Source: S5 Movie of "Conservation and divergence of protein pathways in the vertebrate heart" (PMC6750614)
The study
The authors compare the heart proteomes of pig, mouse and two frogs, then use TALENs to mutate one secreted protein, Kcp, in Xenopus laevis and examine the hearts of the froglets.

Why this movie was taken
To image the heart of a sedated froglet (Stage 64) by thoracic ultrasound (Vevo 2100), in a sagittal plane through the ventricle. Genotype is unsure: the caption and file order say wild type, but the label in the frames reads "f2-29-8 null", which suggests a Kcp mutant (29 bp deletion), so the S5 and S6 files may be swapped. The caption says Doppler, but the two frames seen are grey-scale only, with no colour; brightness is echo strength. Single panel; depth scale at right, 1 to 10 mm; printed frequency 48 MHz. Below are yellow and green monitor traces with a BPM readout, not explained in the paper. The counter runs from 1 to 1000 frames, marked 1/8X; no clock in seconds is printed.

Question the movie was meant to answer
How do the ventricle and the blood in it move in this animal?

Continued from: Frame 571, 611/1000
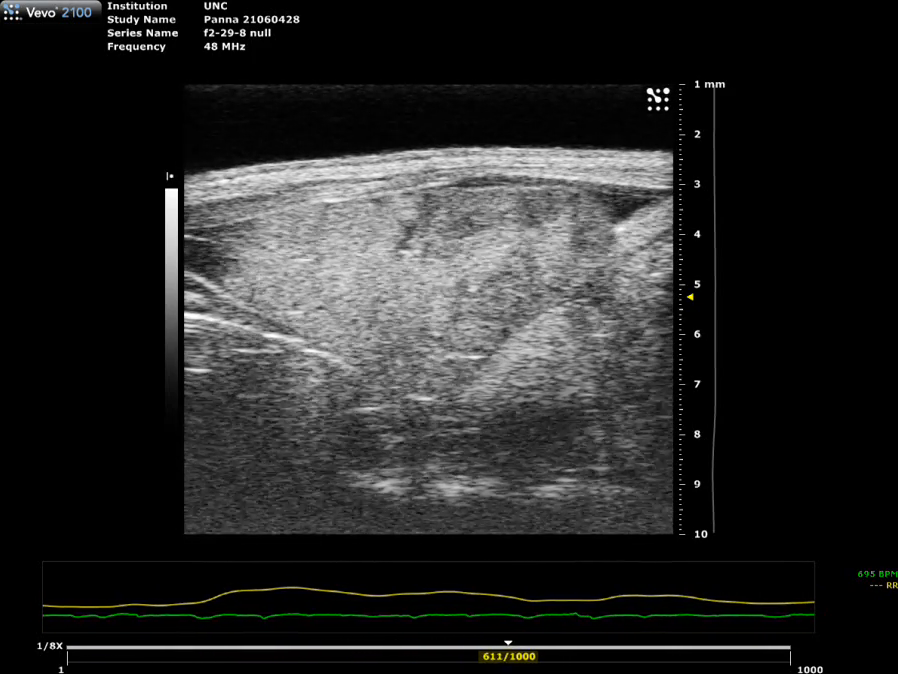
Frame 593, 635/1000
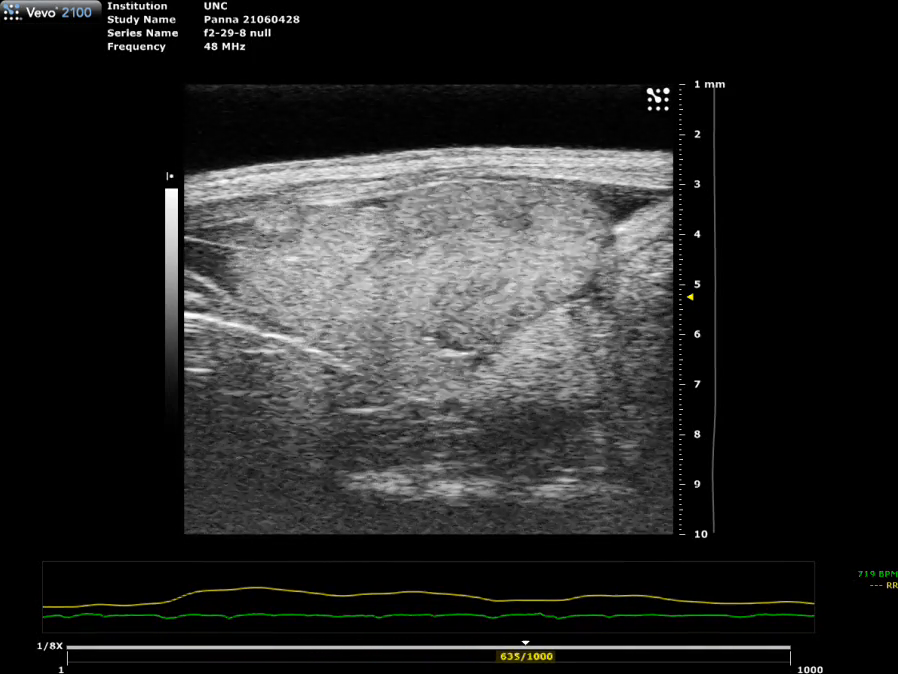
The ventricle makes its quickest re-expansion of the third refilling, and the atrium appears to begin its squeeze. The front surface swings out fastest near clock 621 and is back against the chest wall by 635. At first the streaks of speckle widen between dark muscle. The front wall near the base brightens until about 622, its far end a little later, and the deeper patch brightens fastest near 626, shrinks and fades last. Blood is probably reaching the front trabecular spaces before the deep ones, though changing fibre angle may contribute.

The notch at the front of the ventricular base rises toward the chest wall by 626, then shifts toward the atrium and fades by 635, as the base re-extends. The atrium's far front margin turns at about 624 and darkens between 631 and 635, the phase at which it did so in the two earlier beats, so atrial contraction remains likelier than chance drift through the plane. It starts so close to the fast swing that it may be helping to drive it.

Near the deep junction, the dark slit reopens between short bright echoes by 631, about 210 counts after its last appearance. It is therefore tied to late filling, but could still be a groove or leaflets.

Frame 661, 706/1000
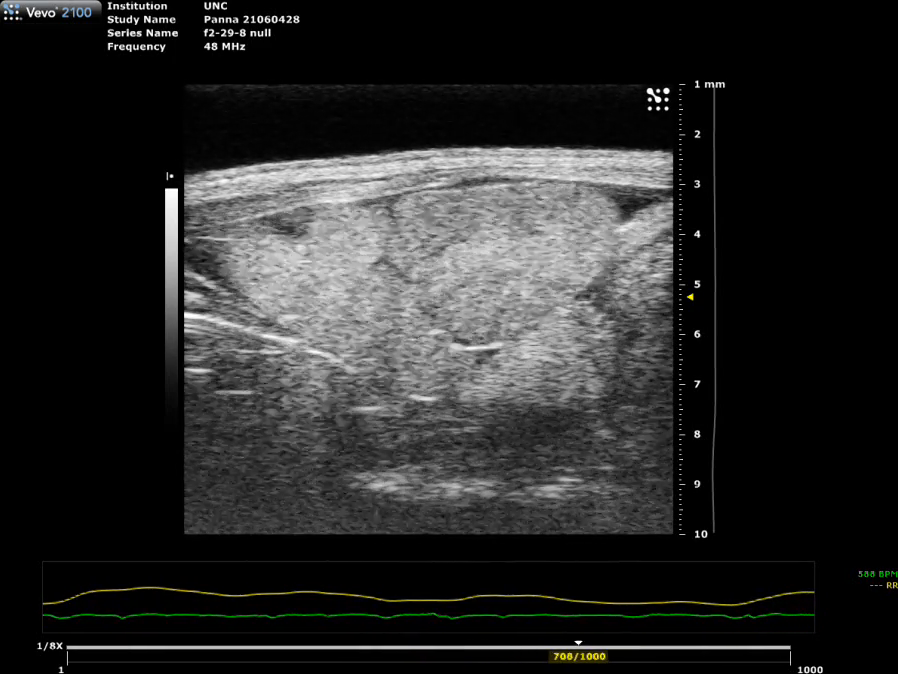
The ventricle takes its last filling from the atrium and begins its fourth systole. By clock 648 its deep dark patch has gone and its speckle is nearly uniform. Its base keeps advancing into the atrium until about 671–682, by more than half a millimetre in front and further at depth, while the atrial lobe is at its narrowest. The front surface has little further to move, so this filling lengthens the ventricle. The pairing supports an atrial contraction that ends here, though passive emptying or through-plane motion remains possible.

Contraction again shows inside first. A thin oblique dark line sharpens by 682, probably muscle bundles drawing together. The border then retreats by roughly half a millimetre by 706, when darker front muscle flanks a bright core and a thin fluid cleft opens. The cleft was similarly thin at 489, so the beat remains about 215–220 counts.

The atrium widens as the base withdraws, and returning speckle leaves only a small dark patch at its far front margin, consistent with venous refilling. The deep bright echo rises and lengthens over a dark slit, again favouring a wall–fluid interface over leaflets.

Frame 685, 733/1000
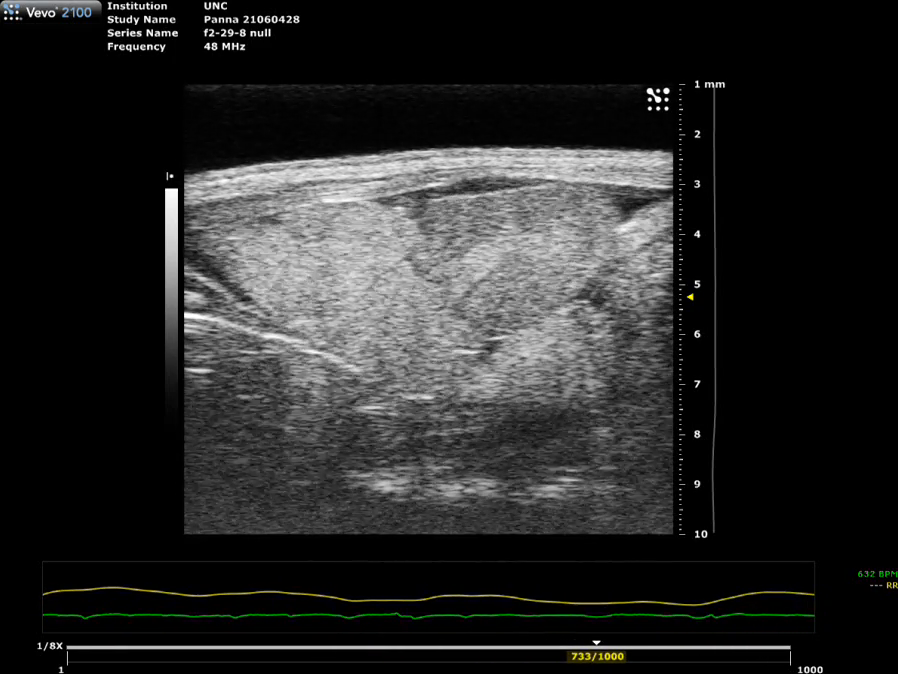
The ventricle drives through the main part of its fourth systole, with its base shortening more than its front surface. The notch retreats from the atrium by roughly half a millimetre, while the front surface withdraws about 0.2 mm and the fluid cleft deepens, mostly after about clock 716.

The front muscle darkens with a sharp edge by 725 and dark tissue then thickens behind, narrowing the bright core to an oblique band. This again fits trabeculae closing together and squeezing blood out, although ejection is not resolved. A thin dark line along the base, present in parts from the start of the interval, joins the notch to the deep slit most completely at 729, then blurs partly by 733. A similar broken line lay there at 71, 283 and 502, so it is a regular feature of early and middle systole. It lies where the atrioventricular opening should be shut, so it could be closed leaflets or the muscular base itself.

The atrium widens, and speckle replaces nearly all the dark patch at its far front margin, consistent with venous filling. The deep slit opens to a wedge by about 721–725 as its bright echo splits, then narrows, as fluid in a groove would if drawn in and displaced.

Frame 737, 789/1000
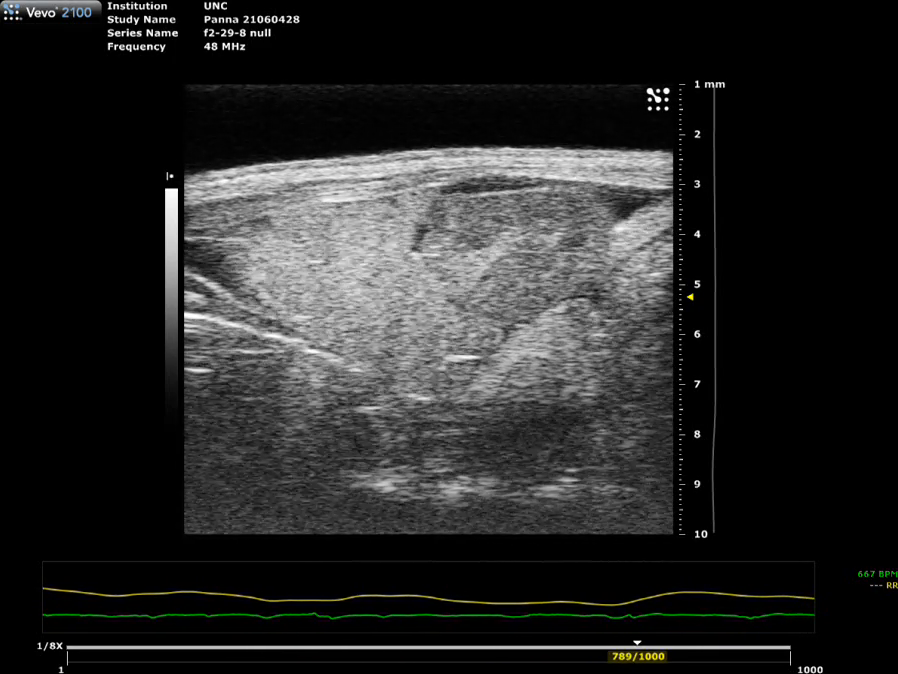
The ventricle reaches the end of its fourth systole, holds its shortened state, and begins to relax from the inside. From about clock 742 to 761 the base barely moves and the fluid cleft stays open, while dark, probably compacted muscle presses the bright core into a narrow oblique band. Most shortening is therefore over, though ejection is not resolved.

By about 772 the core's edges soften. Speckle then spreads from the atrial side, just deep to the notch, into the muscle behind the core by 789, while the front muscle stays dark. Blood is probably entering loosening trabecular spaces, though fibre angle may contribute. The cleft has narrowed only slightly, so internal relaxation precedes the outward swing, as at about 571 one beat earlier.

The notch deepens to about 1 mm, with a short bright echo at its tip, perhaps the edge of the atrioventricular opening. The thin line seen at 729 does not persist through late systole, weakening the closed-leaflet reading. The atrium stays broad, without a squeeze.

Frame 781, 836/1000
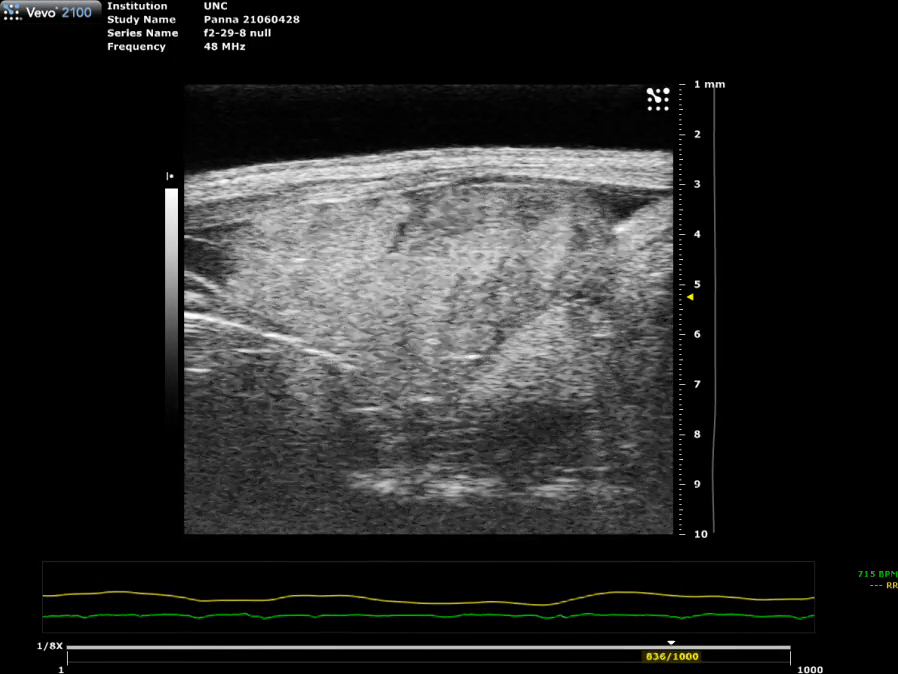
The ventricle moves from internal relaxation into outward re-expansion, and its fourth refilling follows the same route as before. Speckle first broadens the core, just deep to the notch at the base, by about clock 806. It then reaches the far end and breaks into streaks between darker strands by 819–828, and brightens much of the front muscle by 836. The deep patch stays partly dark. Blood is probably entering a central space first and then the clefts between trabeculae, though fibre angle may contribute. In axolotls, whose ventricle is also an undivided sponge, the blood streams mix incompletely (PMC9705478); this movie cannot test that here.

The fluid cleft thins to less than half its depth by 836, with the swing quickest at the very end. The notch moves about 0.4–0.5 mm toward the atrium, mostly after 806, as the base re-extends. The atrium's far front margin moves away from the ventricle and shows no clear squeeze, again suggesting that this first, slower part of filling is driven by ventricular relaxation. The third beat reached this state at about 611–622, so the rhythm stays near 215–225 counts.

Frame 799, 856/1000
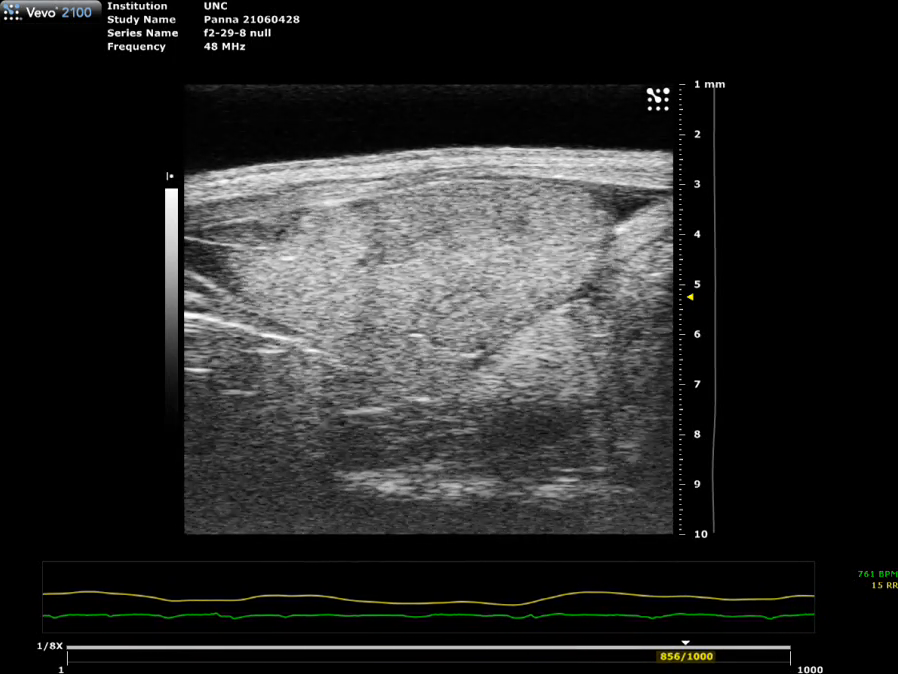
The ventricle completes most of its fourth refilling in a fast phase, and the atrium begins its squeeze almost together with it. The front surface reaches the chest wall by about clock 848. The front muscle is nearly bright at the start; the deep patch brightens fastest near 842, is nearly gone by 854, and by 856 the ventricle is almost uniform. Blood is probably reaching the deep trabecular spaces last, or that muscle relaxes last; changing fibre angle may contribute.

The notch rises to the chest wall by about 843, then moves toward the atrium and fades as the base re-extends by roughly 0.4–0.5 mm. The atrium's far front margin stops moving outward at about 838 and draws in fastest near 852, leaving a dark gap. The slow filling before this interval needed no atrial narrowing, but the atrium turns within a few counts of the ventricle's fastest expansion. Atrial contraction may therefore drive much of the fast filling, though relaxation and through-plane motion are not excluded. In zebrafish, most ventricular filling occurs during atrial systole (PMC5278526).

The deep slit reopens at 849, about 218 counts after its last opening, then thins as its bright border stretches nearly 1 mm toward the atrium. That fits a wall fold pulled out by the expanding ventricle, but leaflets remain possible.

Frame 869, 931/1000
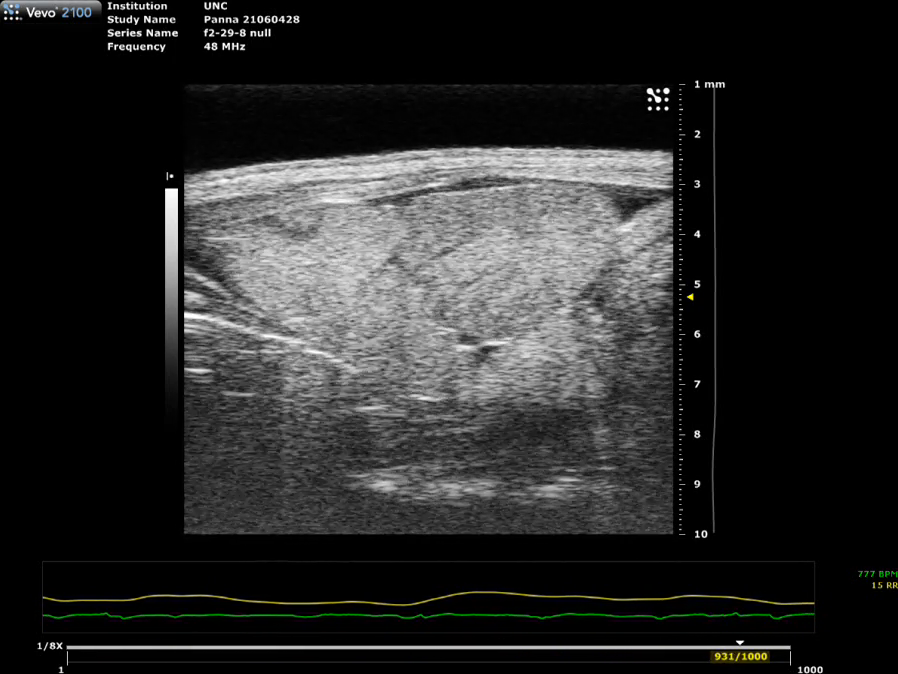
The ventricle ends its fourth filling and enters its fifth systole. Its base keeps advancing into the atrium until about clock 879–892, by roughly half a millimetre in front and nearly twice that at depth, the likely end of atrial emptying. The front surface barely moves meanwhile, and the ventricle stays almost evenly speckled against the chest wall, so the atrium's share of filling is large along the ventricle's length.

Contraction again shows inside first. A thin oblique dark line appears near the base by 892 and sharpens by 905, before the front surface has moved far, so muscle bundles are probably tightening around blood-filled spaces. The border then retreats by nearly 1 mm by 931, fastest after 905. The fluid cleft is thin at 918 and wide by 931, as darker front muscle comes to flank a bright core; ejection itself is not resolved.

The atrium widens as the base withdraws, but its dark far front patch shrinks only after 918, consistent with venous refilling following its own relaxation. The deep echo rises about 0.2 mm and a slit opens beside it, as in earlier systoles. Thin clefts at about 271, 489, 706 and 918 show a regular beat of roughly 215 counts.

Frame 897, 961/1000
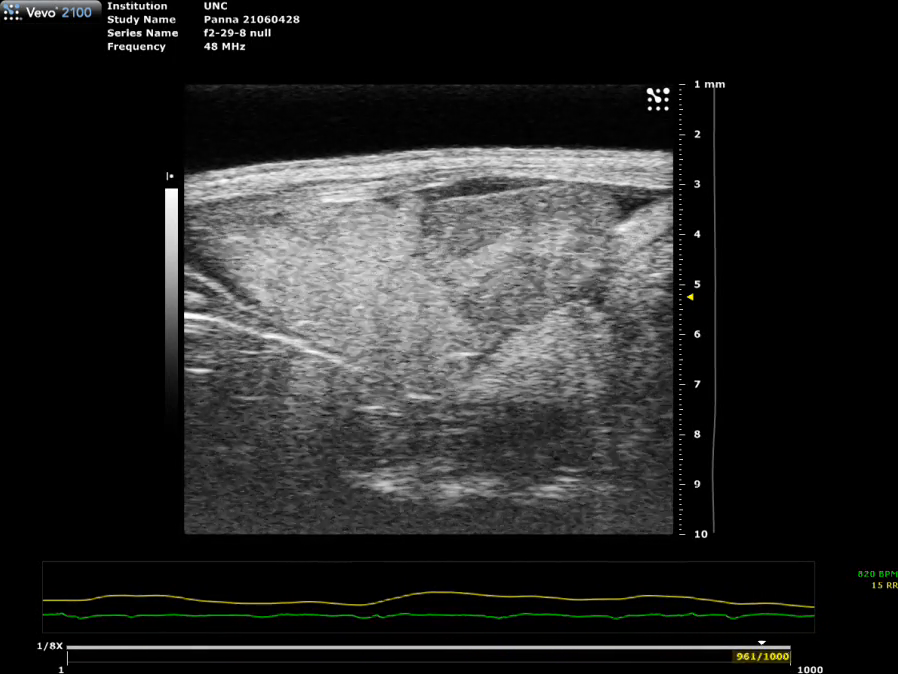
The ventricle drives through the main part of its fifth systole, its base shortening more than its front surface. The base retreats from the atrium by roughly half a millimetre, mostly before about clock 952, while the front surface withdraws only about 0.1–0.2 mm and the fluid cleft deepens.

The front muscle darkens first, edged against the core by 946; the zone behind the core darkens most clearly by 952–956, leaving a narrow oblique bright band. The trabeculae are probably closing together and squeezing blood out, although fibre angle may contribute and ejection is not resolved.

A thin dark line again follows the base from the notch toward the deep slit, until about 946, and then blurs, as it did after 729. It is therefore a repeatable feature of early to middle systole that disappears before relaxation begins. Closed leaflets and the muscular base remain possible, but its close run along the base fits muscle at least as well.

The atrium broadens and speckle replaces its dark far front patch, consistent with venous filling. The deep slit narrows into a line along the ventricle's deep wall, as displaced groove fluid would.

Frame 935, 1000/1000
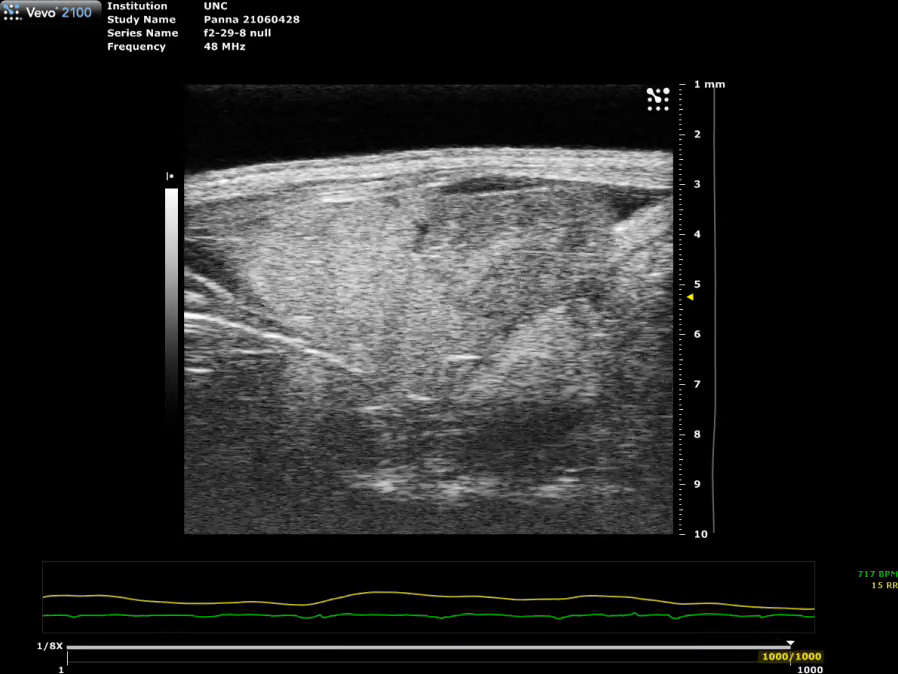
The ventricle finishes its fifth systole, stays shortened, and starts to relax from the inside as the recording ends. Until about clock 974 dark, probably compacted muscle presses the bright core into a narrow oblique band. The core's edges then soften, and by 1000 speckle has spread from the atrial side into the muscle behind it, while the front muscle stays darker. Blood is probably entering loosening trabecular spaces, though fibre angle may contribute. The base has barely moved and the fluid cleft has narrowed only slightly, so internal relaxation again precedes outward re-expansion.

The notch at the base darkens and deepens from about 982, ending near short bright echoes, as at 789; lip of the atrioventricular opening or wall groove both remain possible. The atrium stays broad and unsqueezed.

The whole sequence has repeated at roughly 215 counts with little variation, so the pump is regular in this animal. Blood movement shows as speckle that reshuffles from frame to frame beside stable muscle, but its speed and direction cannot be measured. Its genotype remains uncertain, and the recording gives no true heart rate.

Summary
The froglet's single ventricle fills from an adjoining chamber, most likely an atrium, then contracts its spongy wall to expel blood. Five systoles occur, with matching early stages near clock 71, 283, 502, 706 and 931, so one beat lasts roughly 215 counts.

In each observed systole, dark, probably compacted muscle narrows a bright, probably blood-rich core. The base withdraws about 1.4 mm from the atrium and the front surface about 0.35 mm from the chest wall, opening a fluid cleft. The atrium widens, probably with venous blood. The ventricle stays nearly fully shortened until about 129, 343, 556, 761 and 974.

Refilling has two phases. In the slow one, speckle spreads from the atrial side into the wall while the front of the atrium stays broad. A fast one begins near 191, 407, 621 and 835. Within a few counts the atrium's far front margin turns inward, moving quickest near 208, 422, 638 and 852, probably by atrial contraction. The base goes on advancing until about 35, 245, 460, 675 and 890. The fifth refilling has just begun at 1000.

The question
The movie answers this partly. Ventricular wall motion is clear: the nearly full ventricle at 1 contrasts with systole at 283 and 526, where the base has withdrawn and the front surface has left the chest wall. Frames 789 and 1000 show early relaxation with the cleft still open. The cycle repeats with little variation.

Blood movement is visible only indirectly. The ventricle's bright core and the atrium reshuffle their speckle from frame to frame, whereas late-systolic muscle keeps its pattern, and reshuffling speckle advances along the ventricle's centre at 388–403 and 806–836. Amphibian blood is strongly echogenic because its red cells are nucleated (PMC9705478). Without flow colour, direction, speed and ejection cannot be read. No seconds clock gives a heart rate. The frames here are labelled "null" and those of the companion S6 movie "f2-29-7-het", so neither is labelled wild type, and the uncertainty prevents any conclusion about Kcp.

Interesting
1. Filling seems shared between relaxation and atrial contraction. The ventricle brightens inside before it swings outward (771–789 and 974–1000), and about half of the front surface's return precedes the fast phase. Yet only about 10–30% of the base's return does; the rest comes as the atrium narrows. In zebrafish, filling occurs predominantly during atrial systole (PMC5278526). I am fairly sure of the order, less of the cause. Colour Doppler with atrial and ventricular pressures could test it.

2. The base moves far more than the front surface (283–311, 706–733), while the atrium widens and its speckle reshuffles rapidly. Basal shortening may help draw venous blood into the atrium. The motion is clear in this plane, but suction is a guess. Three-dimensional imaging with venous Doppler and atrial pressure could test it.

3. A thin dark line follows the base between the chambers in early to middle systole of every beat (for example 71, 283, 502, 729 and 931–946) and fades before relaxation; a notch deepens at the base later. These may be closed atrioventricular leaflets and the lip of the opening, or muscular folds. My confidence is low. A zoomed, faster scan with Doppler, followed by histology in the same plane, could identify them.

